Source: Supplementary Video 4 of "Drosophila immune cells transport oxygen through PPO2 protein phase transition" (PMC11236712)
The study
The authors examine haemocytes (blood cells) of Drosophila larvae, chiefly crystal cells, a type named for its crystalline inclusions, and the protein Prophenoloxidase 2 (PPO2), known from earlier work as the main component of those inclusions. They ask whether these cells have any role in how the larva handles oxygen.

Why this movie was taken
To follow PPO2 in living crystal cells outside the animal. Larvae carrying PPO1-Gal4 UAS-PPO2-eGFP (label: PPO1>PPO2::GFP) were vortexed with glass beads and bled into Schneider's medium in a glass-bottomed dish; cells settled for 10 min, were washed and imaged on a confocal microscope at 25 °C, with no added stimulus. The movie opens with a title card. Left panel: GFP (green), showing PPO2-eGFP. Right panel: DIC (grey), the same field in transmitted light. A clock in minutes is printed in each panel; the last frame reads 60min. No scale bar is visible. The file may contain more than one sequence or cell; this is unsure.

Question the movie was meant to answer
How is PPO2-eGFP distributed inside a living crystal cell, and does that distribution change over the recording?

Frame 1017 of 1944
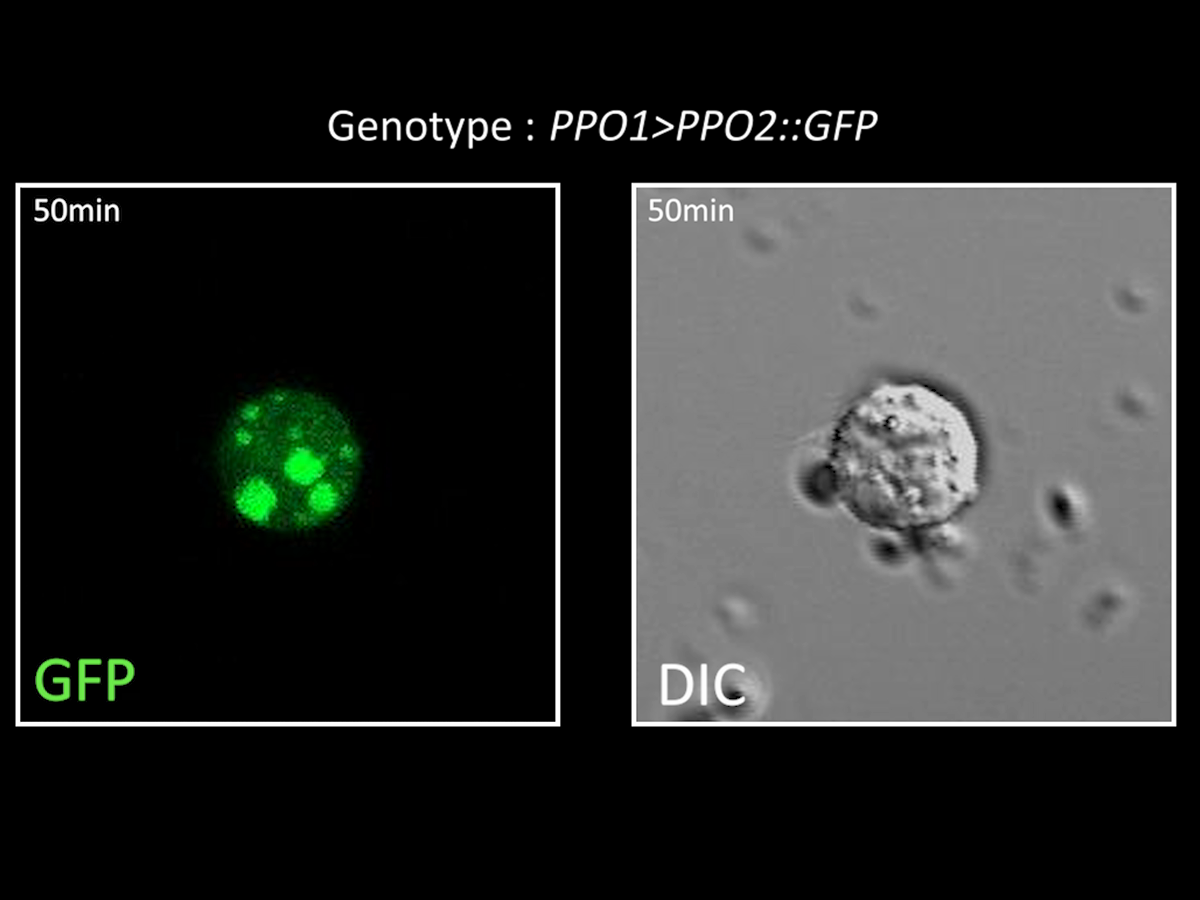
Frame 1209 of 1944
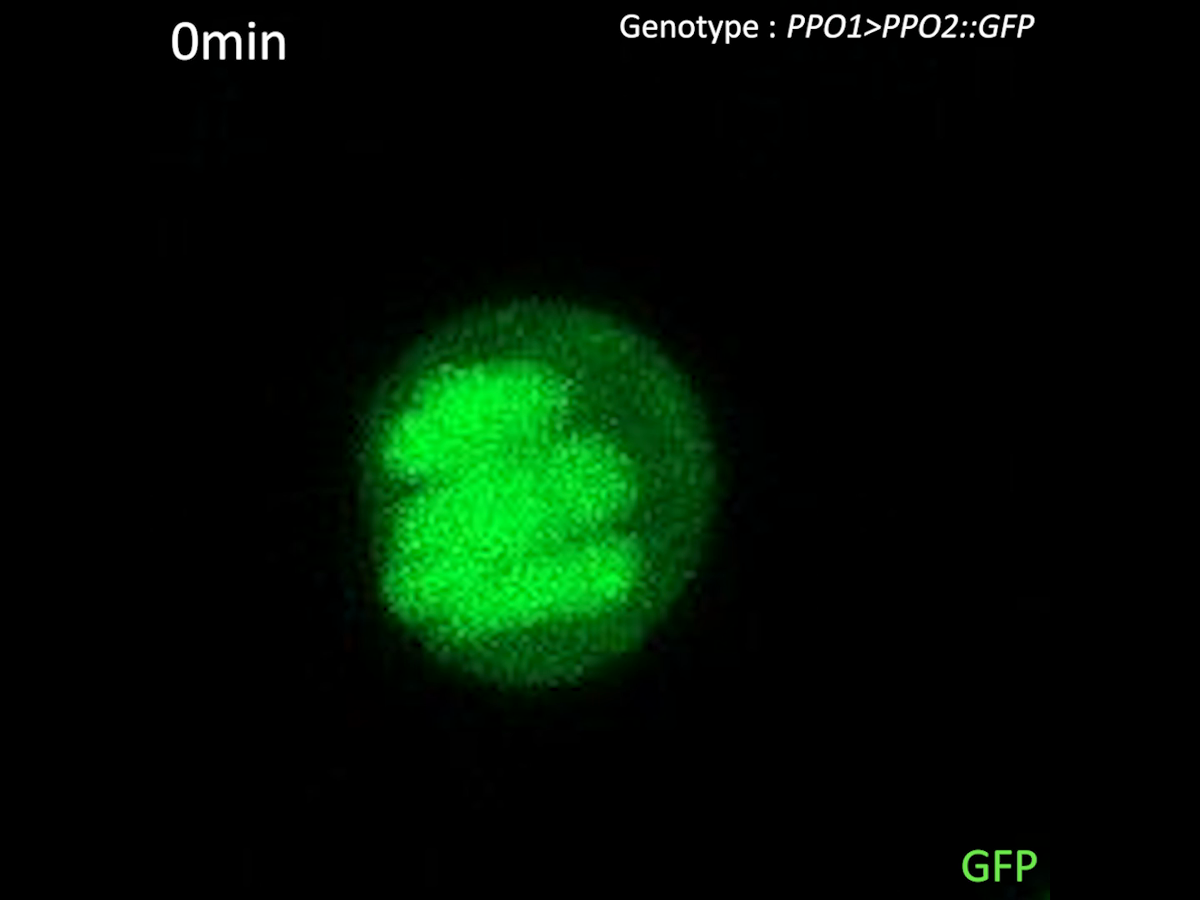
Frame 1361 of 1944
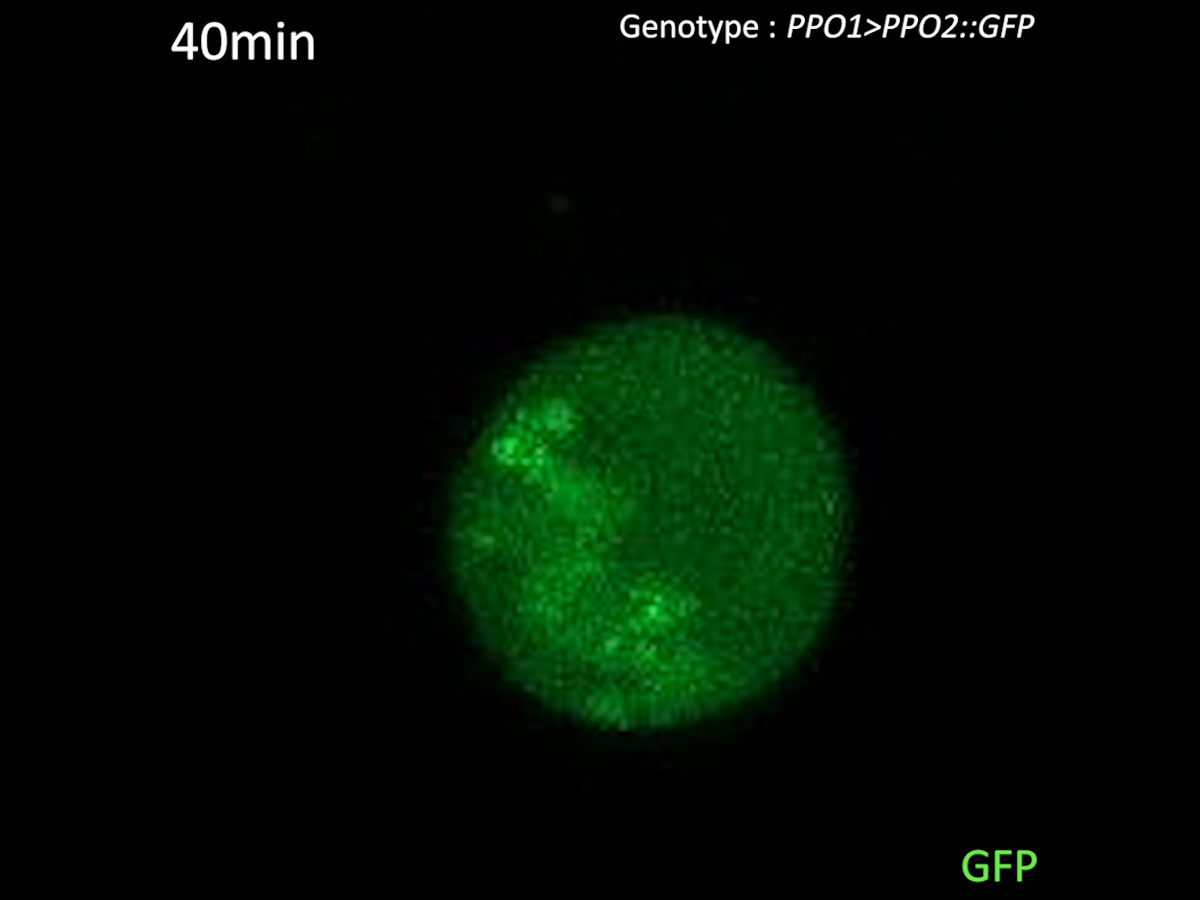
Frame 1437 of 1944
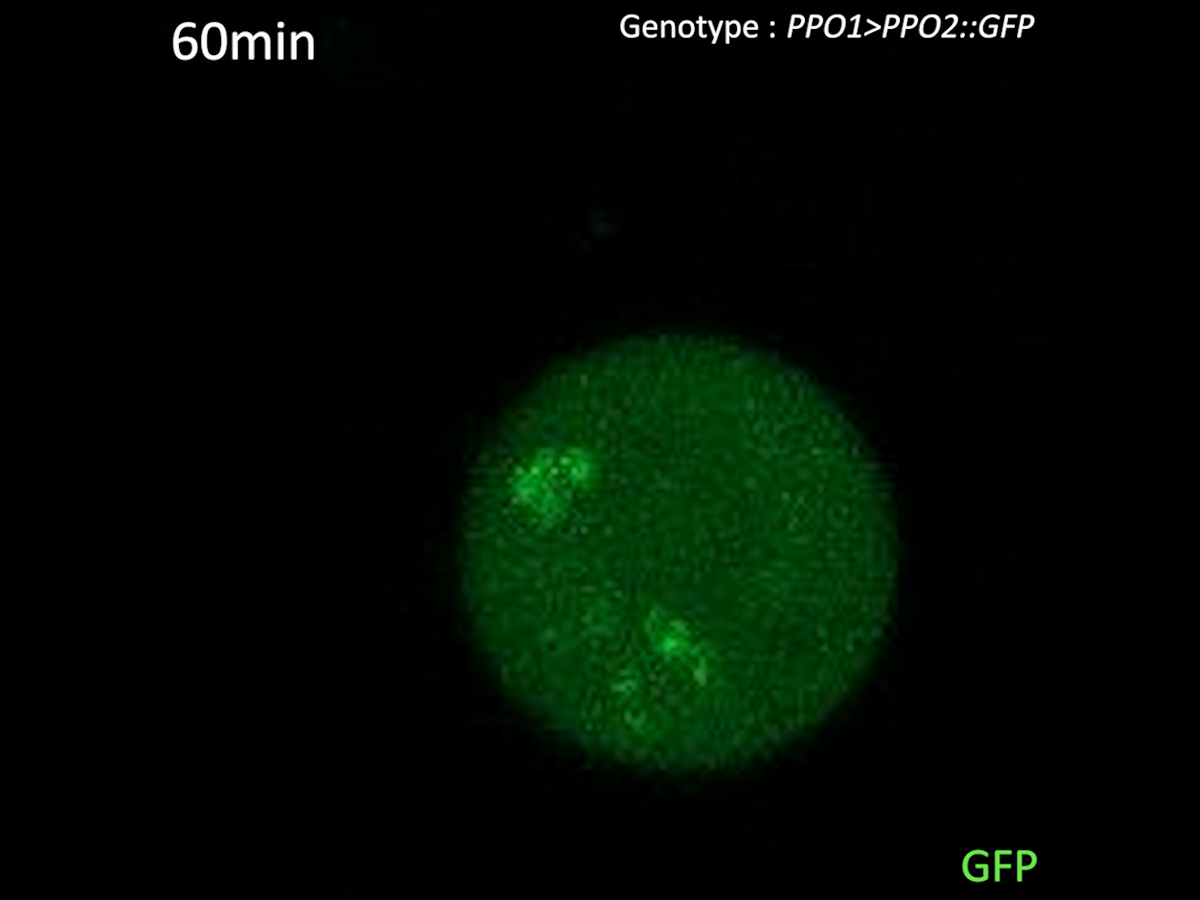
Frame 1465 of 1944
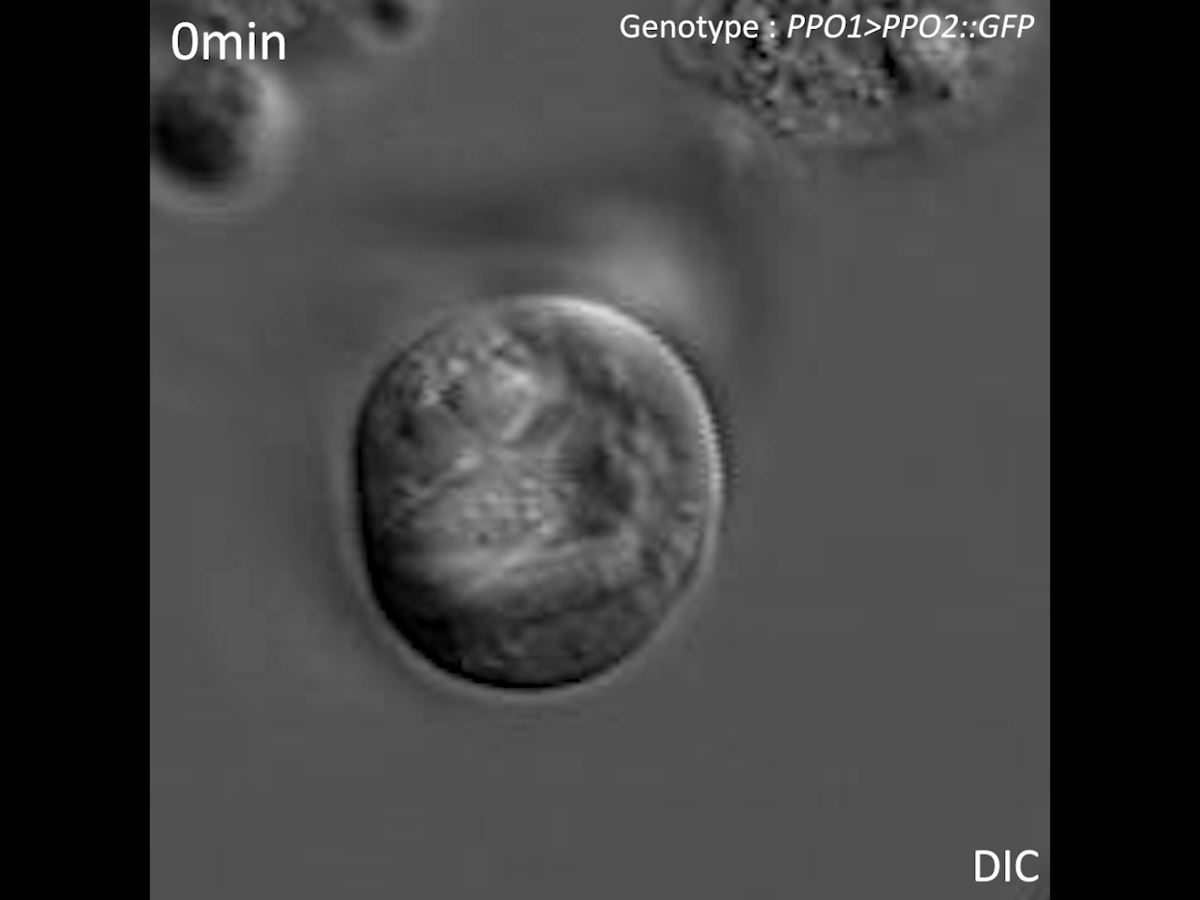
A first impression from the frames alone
Slabs turn into a haze that keeps their shape for tens of minutes, suggesting an intermediate between crystal and dissolved PPO2. Seen: slab edges blur from about 10–20 min, yet a dimmer PPO2-eGFP band keeps the slabs' position and stepped outline to about 40 min and clears only by about 55 min. Slabs fade over their area rather than only shrinking inward. Established: freely dissolved protein would spread across a cell far faster than this. Inference: the haze is still held together, for example as a loosened lattice, gel or dense protein phase, so disassembly may have two steps, loss of order and then release. Out-of-focus slabs thinning above or below the section could mimic this.

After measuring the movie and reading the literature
Dissolving protein slabs fade faster than they shrink
In the one dissolving fly blood cell shown, all three protein slabs dimmed by about a third to a half from edge to core within 15 minutes while their joint outline lost only about a tenth of its area, and a patchy remnant kept the old position to about 40 minutes, but a single optical slice cannot tell a loosened solid from slabs that are thin, thinning or tilting.

The tests that would decide this come first: a z-stack, photobleaching recovery, and a lattice probe at the haze stage. None exists in the material, so the proposed intermediate is untested. The evidence is one disassembling cell, one optical plane, three slabs and 13 time points.

Crystal cells of fly larvae store Prophenoloxidase 2 as crystals. Here the crystals dissolve within an hour outside the animal. The first reader saw slabs become a haze that keeps their shape. That part is real. Between 5 and 20 minutes the slab signal above the dispersed protein fell to about 0.60, 0.59, 0.63 and 0.64 from edge to core, and 3 of 3 slabs fell to 0.51-0.68. The footprint lost 8% by one measure and 11% by another. After 25 minutes the remnant retreated in patches. Two details are corrected: the slab edge had not broadened at 10 minutes but had at 15-20, and puncta persist at 60 minutes.

Free protein would spread through the cell in seconds to tens of seconds (established), so the excess must be bound, enclosed or continuously supplied (inference). Slabs as thick as they are wide, dissolving equally from all faces, would lose their edges and about half their area by this stage. This favours loss through the whole volume, at about 40%. But when I made the simulated slabs only 0.6 micrometre thick, ordinary recession gave nearly the observed numbers, and their true thickness is unknown. Tilt is also open: the cell rolls, changes shape and swells 31% in section, and DIC shows straight slab edges at 20-25 minutes. The steady sharpness of the cell outline speaks only against global defocus.

Other results went against the reading or gave nothing. The haze texture recurred in 5 of 7 intervals, but intact slabs failed the same test at 0-5 minutes. DIC relief did not fall in step. Some slabs lost more at the edge than in the core. The dispersed pool did not rise.

The paper prints this cell in Fig 3b, haze visible, and says only that crystals dissolved. It raises gel-like steps for formation; Fig 4 and Extended Data Figs 5 and 6 show fixed cells in two states. The nearest other paper opened, PMC6646922, shows live PPO2::GFP crystals without a dissolution course. What is left as new is the measured fading pattern in one cell. Two-step disassembly is a hypothesis, at about 20%.

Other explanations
(a) Slabs tilt, move out of the section or thin mainly along z, about 30%. For: the cell rolls, changes shape and swells; DIC shows straight slab edges at 20-25 min where GFP is hazy. Against: 3 of 3 slabs dim together and the cell outline stays sharp. Not excluded.
(b) Ordinary recession from all faces, about 20%. For: plates about 0.6 um thick in z reproduce the fading and footprint nearly. Against: slabs are about 1.7-2.7 um wide in plane and crystals in Videos 1-2 are solid bodies rather than thin sheets, but those are other, fixed cells. Thick slabs are excluded as sole cause before 20 min.
(c) Unequal bleaching of immobile GFP or acid quenching, about 10%. For: section total falls 40%; the paper links low pH to dissolution. Against: from 5 to 20 min the dispersed pool falls only about 10% (94.8 to 85.6); the assembling cell gains signal, laser settings unknown. Mobile refill keeps it open.
(d) Display or compression artefact, below 5%: duplicates removed, little saturation, and the same haze is in Fig 3b.
(e) A dying, vortexed cell as trigger: concerns the cause, untested.

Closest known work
Nearest, opened: PMC11236712, same cell, reports dissolution with two states; left as new is only the measured pattern (fading ahead of shrinking, patchy remnant) in one cell.
PMC6646922 (opened): live PPO2::GFP crystal cells, defined crystals or cytosolic, 'different stages', fractured crystals with glt-RNAi; no dissolution time course.
PMC4006879 (opened in part): crystals contain PPO2; release involves cell rupture and crystal dissolution (citing Bidla 2007, not opened); no dynamics.
PMC4595066 (opened in part): crystal cells rupture on injury.
PMC5915427 (abstract only): mineral dissolution through an amorphous phase; same idea, other material.
PMC8561820 (abstract only): ordered nanostructures in protein dense phases, in vitro.
Eight searches, open-access titles and abstracts only, found no time-resolved study of a native in-cell protein crystal dissolving this way.

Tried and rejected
Thick-slab simulation alone as proof against recession: withdrawn after thin plates (0.6 um) fitted nearly as well. Per-slab local re-registration: several shifts hit the search limit, weak. DIC relief as lattice readout: flat, granules enter the area. Texture test without shift control: background also correlated; with it, intact slabs at 0-5 min did not pass. Half-maximum area after 40 min: unreliable near background. Mass balance: dispersed level does not rise; swelling, bleaching, leak and out-of-plane volume cannot be separated. Assembling cell as reverse case: unexplained drop to half brightness at 15 min, so no clean control.

